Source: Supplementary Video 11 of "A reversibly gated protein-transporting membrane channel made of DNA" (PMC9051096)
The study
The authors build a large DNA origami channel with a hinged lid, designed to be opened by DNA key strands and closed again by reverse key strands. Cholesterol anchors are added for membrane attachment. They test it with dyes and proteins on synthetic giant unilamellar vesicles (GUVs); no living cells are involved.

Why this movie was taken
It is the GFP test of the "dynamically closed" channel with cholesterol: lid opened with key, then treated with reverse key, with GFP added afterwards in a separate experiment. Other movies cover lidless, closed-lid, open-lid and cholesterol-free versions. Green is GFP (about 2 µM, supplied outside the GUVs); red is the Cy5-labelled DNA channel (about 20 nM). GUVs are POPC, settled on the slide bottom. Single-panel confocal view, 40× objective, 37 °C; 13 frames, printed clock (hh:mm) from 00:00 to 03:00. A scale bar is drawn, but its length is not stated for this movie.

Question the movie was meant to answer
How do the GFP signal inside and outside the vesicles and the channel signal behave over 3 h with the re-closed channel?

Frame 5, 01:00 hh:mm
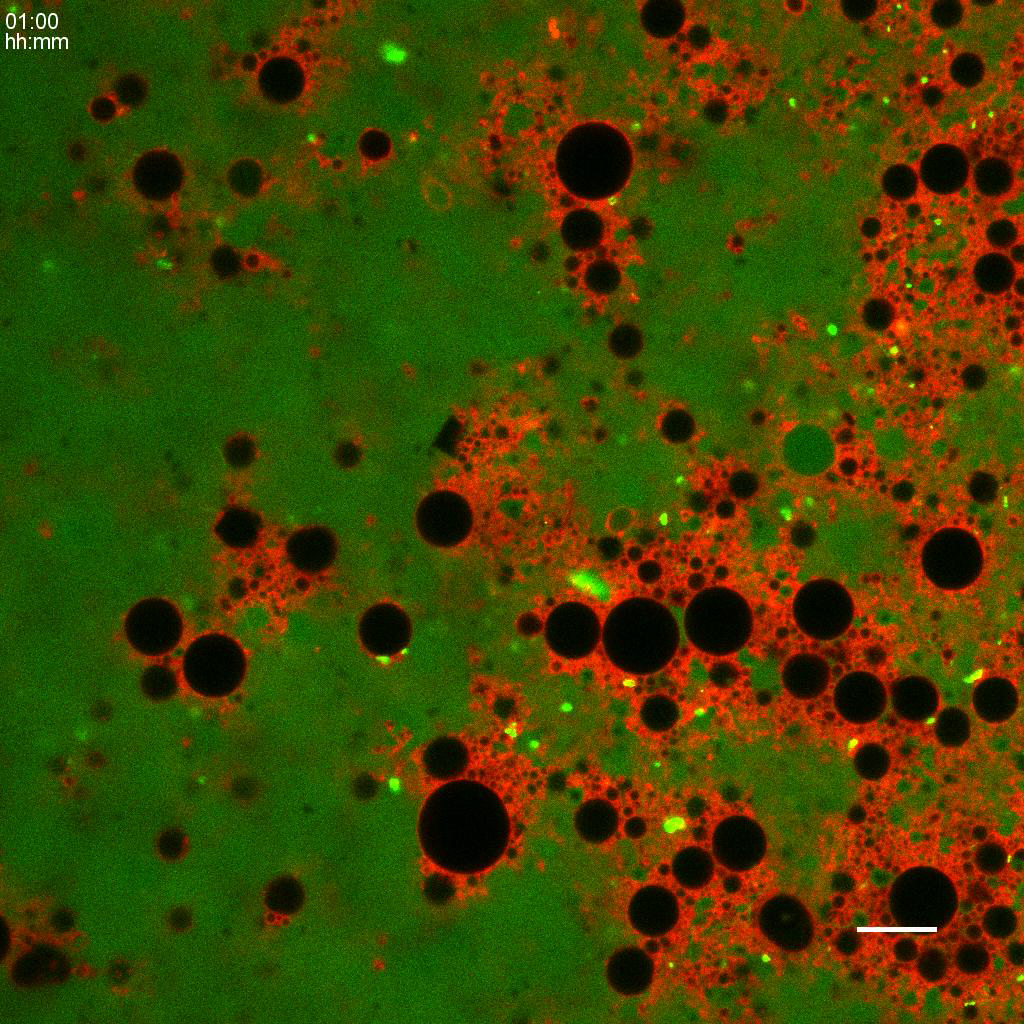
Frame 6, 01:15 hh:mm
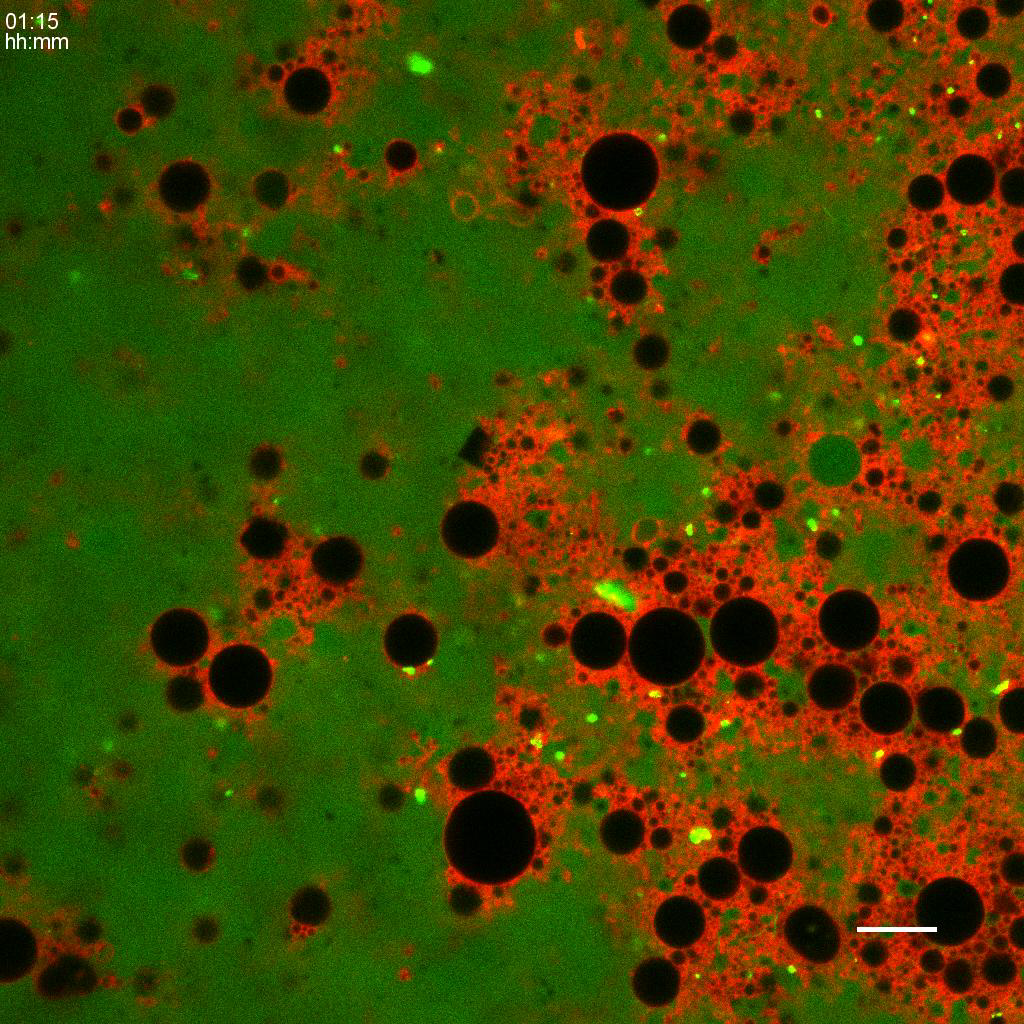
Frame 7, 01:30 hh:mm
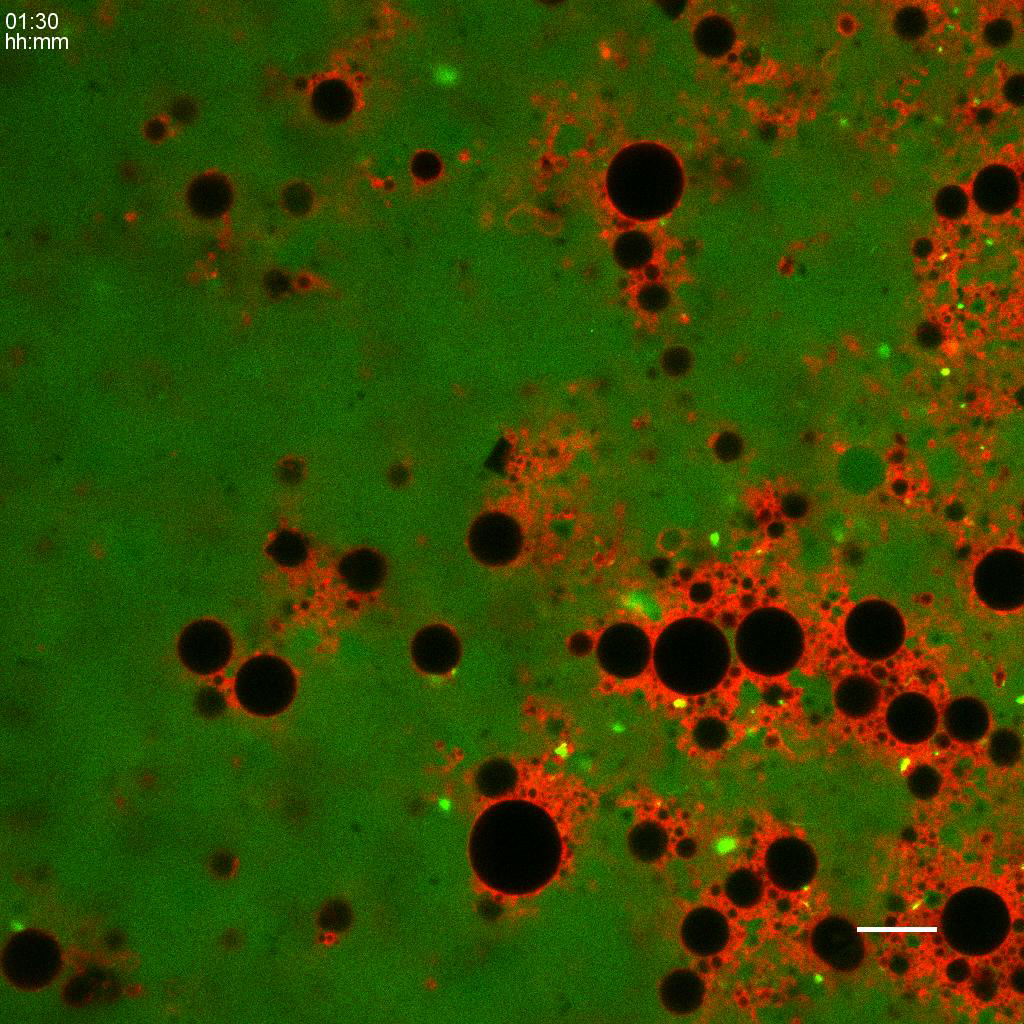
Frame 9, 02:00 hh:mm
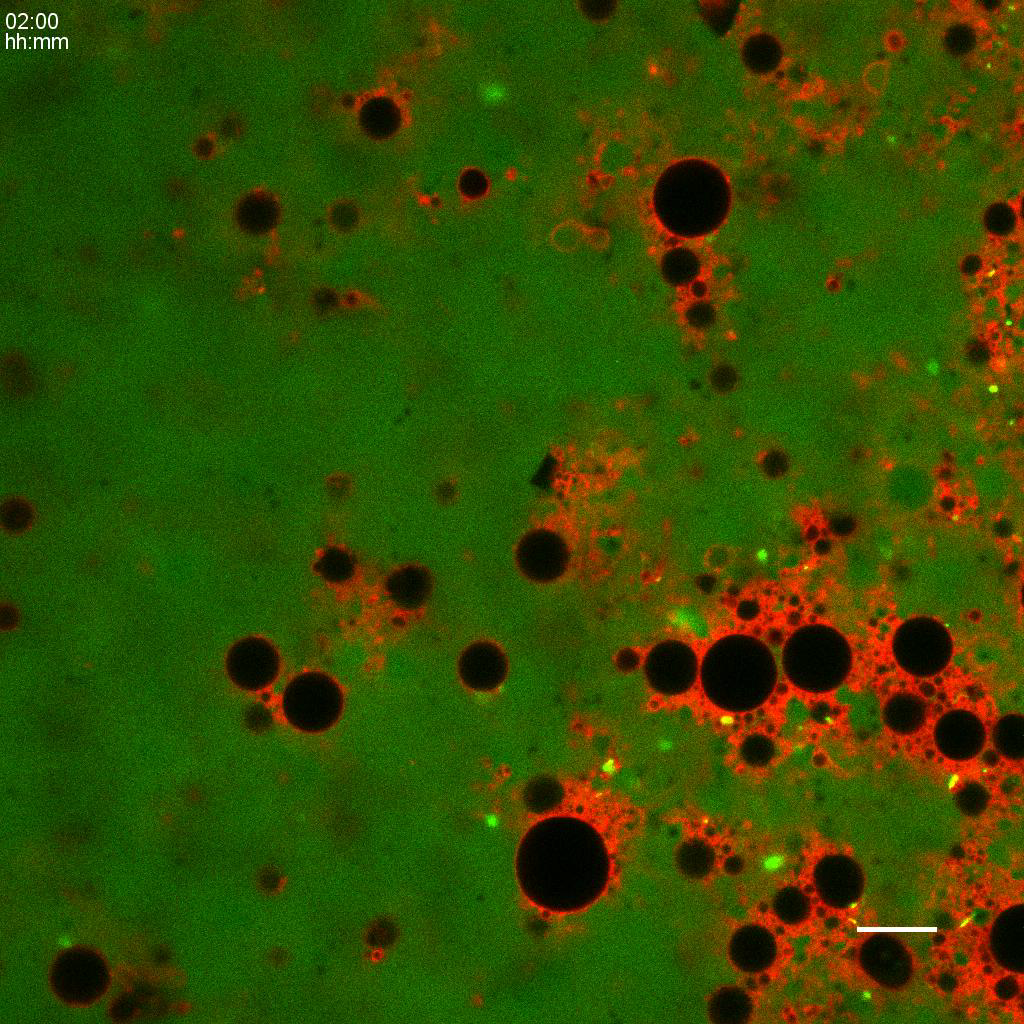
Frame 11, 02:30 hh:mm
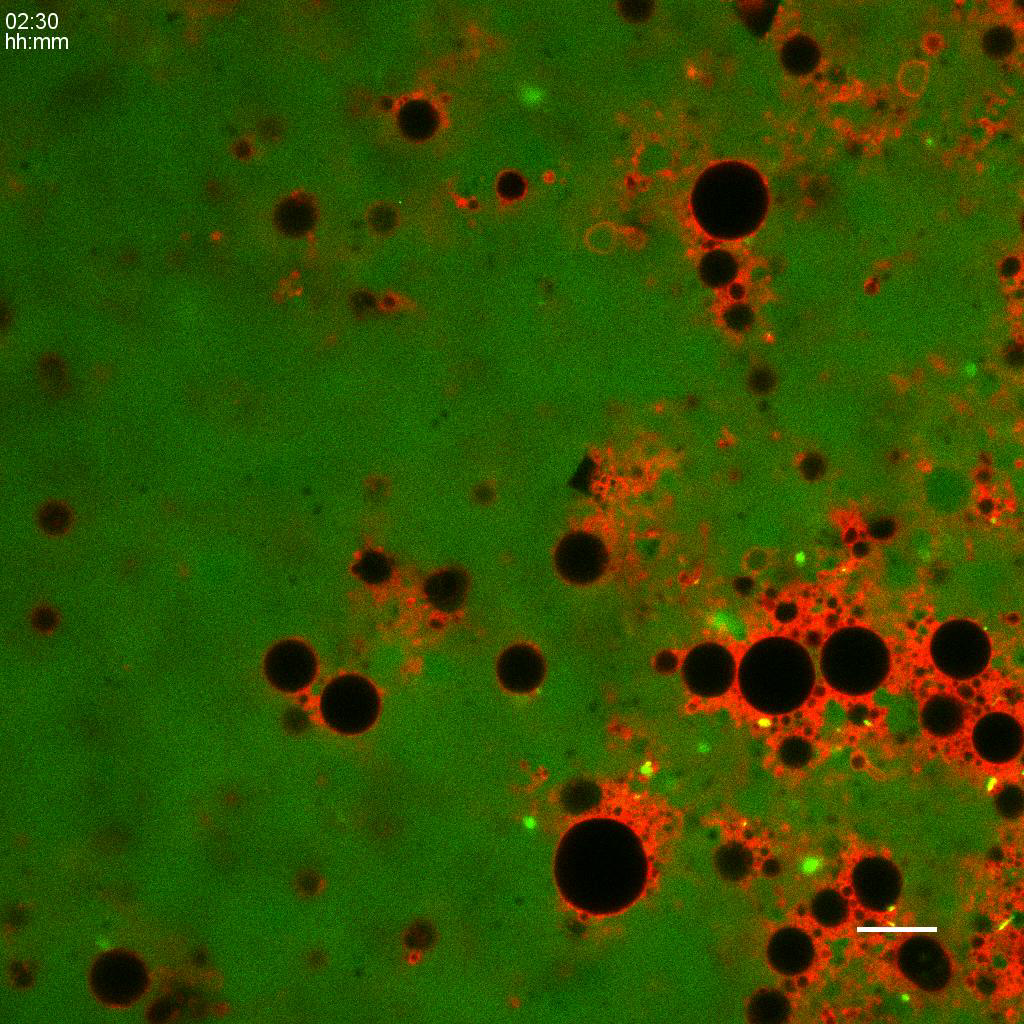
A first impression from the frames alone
GFP- and channel-positive spots accumulate inside a dark oval vesicle. Seen: an oval GUV shows one faint inner spot at about 01:00 and several brighter ones by 03:00, carrying both GFP and channel, while the rest of its lumen stays dark. A lasting oval shape implies spare membrane area. Inference: inward buds may be pinching medium and the channel-bearing outer leaflet into the vesicle, possibly driven by slow osmotic shrinkage or by DNA crowding on the membrane. That would carry GFP inside without any pore. Existing nested vesicles coming into focus, or GFP aggregates on the membrane above or below, remain possible.

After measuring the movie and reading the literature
Glowing spots appear inside one dark oval vesicle
One of the 22 large dark artificial vesicles measured at three hours shows three spots of green protein with red DNA channel; they flicker largely with the microscope's focus, may also gain green over time, and cannot be placed inside or beneath the vesicle from one image plane.

The paper asks whether a re-closed DNA channel keeps GFP out of vesicles. In this movie one dark oval vesicle shows inner spots in both colours.

The spots are real. After tracking, the main spot exceeds its surroundings by 30 grey levels of GFP at 1:15 and 47 at 3:00, with red excess at the same place; two weaker spots reach 23 and 18, while the lumen stays at 12-15. At 3:00 this is 1 of 22 surveyed vesicles. It is one event in one movie. None of the five other movies opened showed the same multi-spot form.

The described accumulation is doubtful. The main spot shines at 1:00-1:15, nearly vanishes at 1:30 and returns. Its changes follow apparent diameter changes at 0.8 or better in 17 of 20 other tracked vesicles, while the three largest do not follow. A plane moving towards the slide would do this (inference). The weaker spots follow focus less closely.

Whether anything grows beyond focus depends on the proxy. With neighbour diameters, time remains significant for all three spots, and GFP rises from 21 to 47 between 1:00 and 3:00 at similar diameter. With mean red as the proxy, the main spot has no time term (t = -0.9) and the others only 1.8 and 1.9. Mean red may itself rise through channel binding, but I cannot separate the two. The main spot's red-to-green ratio ends at 0.37, equal to open medium, from 0.96 at 0:45. Red did not rise between 1:00 and 3:00, so channel accumulation after 1:00 is not supported. Bleed-through alone is unlikely to supply the red.

The deciding tests, a z-stack, lipid dye and bleaching of outside GFP, do not exist here. I favour structures already associated with an imperfect emulsion-made vesicle (45%), though frames 1-3 do not show them at overlapping diameters. Pure focus drift over unchanged structures (25%), new inward buds (20%) and stuck aggregates (10%) remain. Against budding, no neck is visible; vesicle shrinkage is unsettled because two diameter measures disagree. By eye, one small vesicle in the closed-lid movie gains a GFP-rich edge spot, more like attachment.

The source passages, Fig. 5 and the supplements examined do not mention such spots. Medium-filled invaginations of POPC vesicles under osmotic stress are known, as is inward deformation by DNA origami. At most this is a weak single case of a known kind: a spot within an outline in one plane is not evidence of transport.

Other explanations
(1) Focus drift over unchanged structures, about 25%. For: changes track focus; with mean red as covariate no time term remains for spot 1 (t=-0.9). Against: with diameters as covariate time remains, and spot colour changes. (2) New inward buds or medium-filled pockets of channel-coated membrane, the first reader's idea, about 20%. For: absent in frames 1-3, green gain at similar diameter, final colour equals medium, oval has spare area, aspect ratio rises slightly. Against: no neck seen, red does not rise between frames 5 and 13, 1 vesicle only. Deflation is unsettled: thresholded diameters of the three largest tracked GUVs go 88.2 -> 87.9, 72.7 -> 70.1 and 72.7 -> 70.2 px, but half-max diameters of two of them rise, 93 -> 99 and 77 -> 79. (3) GFP/channel aggregates stuck above or below, about 10%. For: two-coloured aggregates exist (median red/green 0.57 in a check, 0.79 at a looser threshold) and MOESM13 has an edge spot. Against: spots are no brighter than medium. (4) All red being bleed-through: unlikely, green objects in the cholesterol-free movie have red/green about 0.1 against 0.37-0.96, assuming equal display settings.

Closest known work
Nearest, PMC10859933 (opened in passages): sucrose-filled POPC GUVs in glucose, when deflated, form spherical invaginations about 2 um in radius containing outside medium, and some later become internal vesicles. Same lipid and similar solutes; differs by imposed osmotic steps, no DNA, many buds. PMC8785185 (opened in passages): DOPC GUVs make internal daughter vesicles with outside dye after osmotic cycling. PMC5824810 (opened in passages): curved cholesterol DNA origami plus hyperosmotic stress gives outward tubules, shallow invaginations or inward tubules; flat forms no change. PMC12511405 (opened in passages): DNA triangles bud inward or outward depending on cholesterol placement. PMC6081385 (not opened; abstract): inward tubes in deflated GUVs. Left as new: at most a single vesicle with possible GFP gain in spots during a DNA-pore influx test, mechanism untested.

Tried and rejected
Noise: rejected. Whole-lumen leak: GFP flat. Steady build-up: rejected, spots dim at frames 7, 9 and 11. Focus only: not rejected, because the two focus proxies disagree about a remaining time trend. The averaged half-max diameter of a check mixed missing values and was replaced in a check. The survey first failed and was rerun; it clearly finds the oval only at frame 13 (48), while at frame 7 the oval scores 9, no better than weak hits in other GUVs, so it is insensitive to faint spots and misses small GUVs. Deflation: thresholded and half-max diameters disagree. No further measurements were run after the check because the call budget was nearly spent.

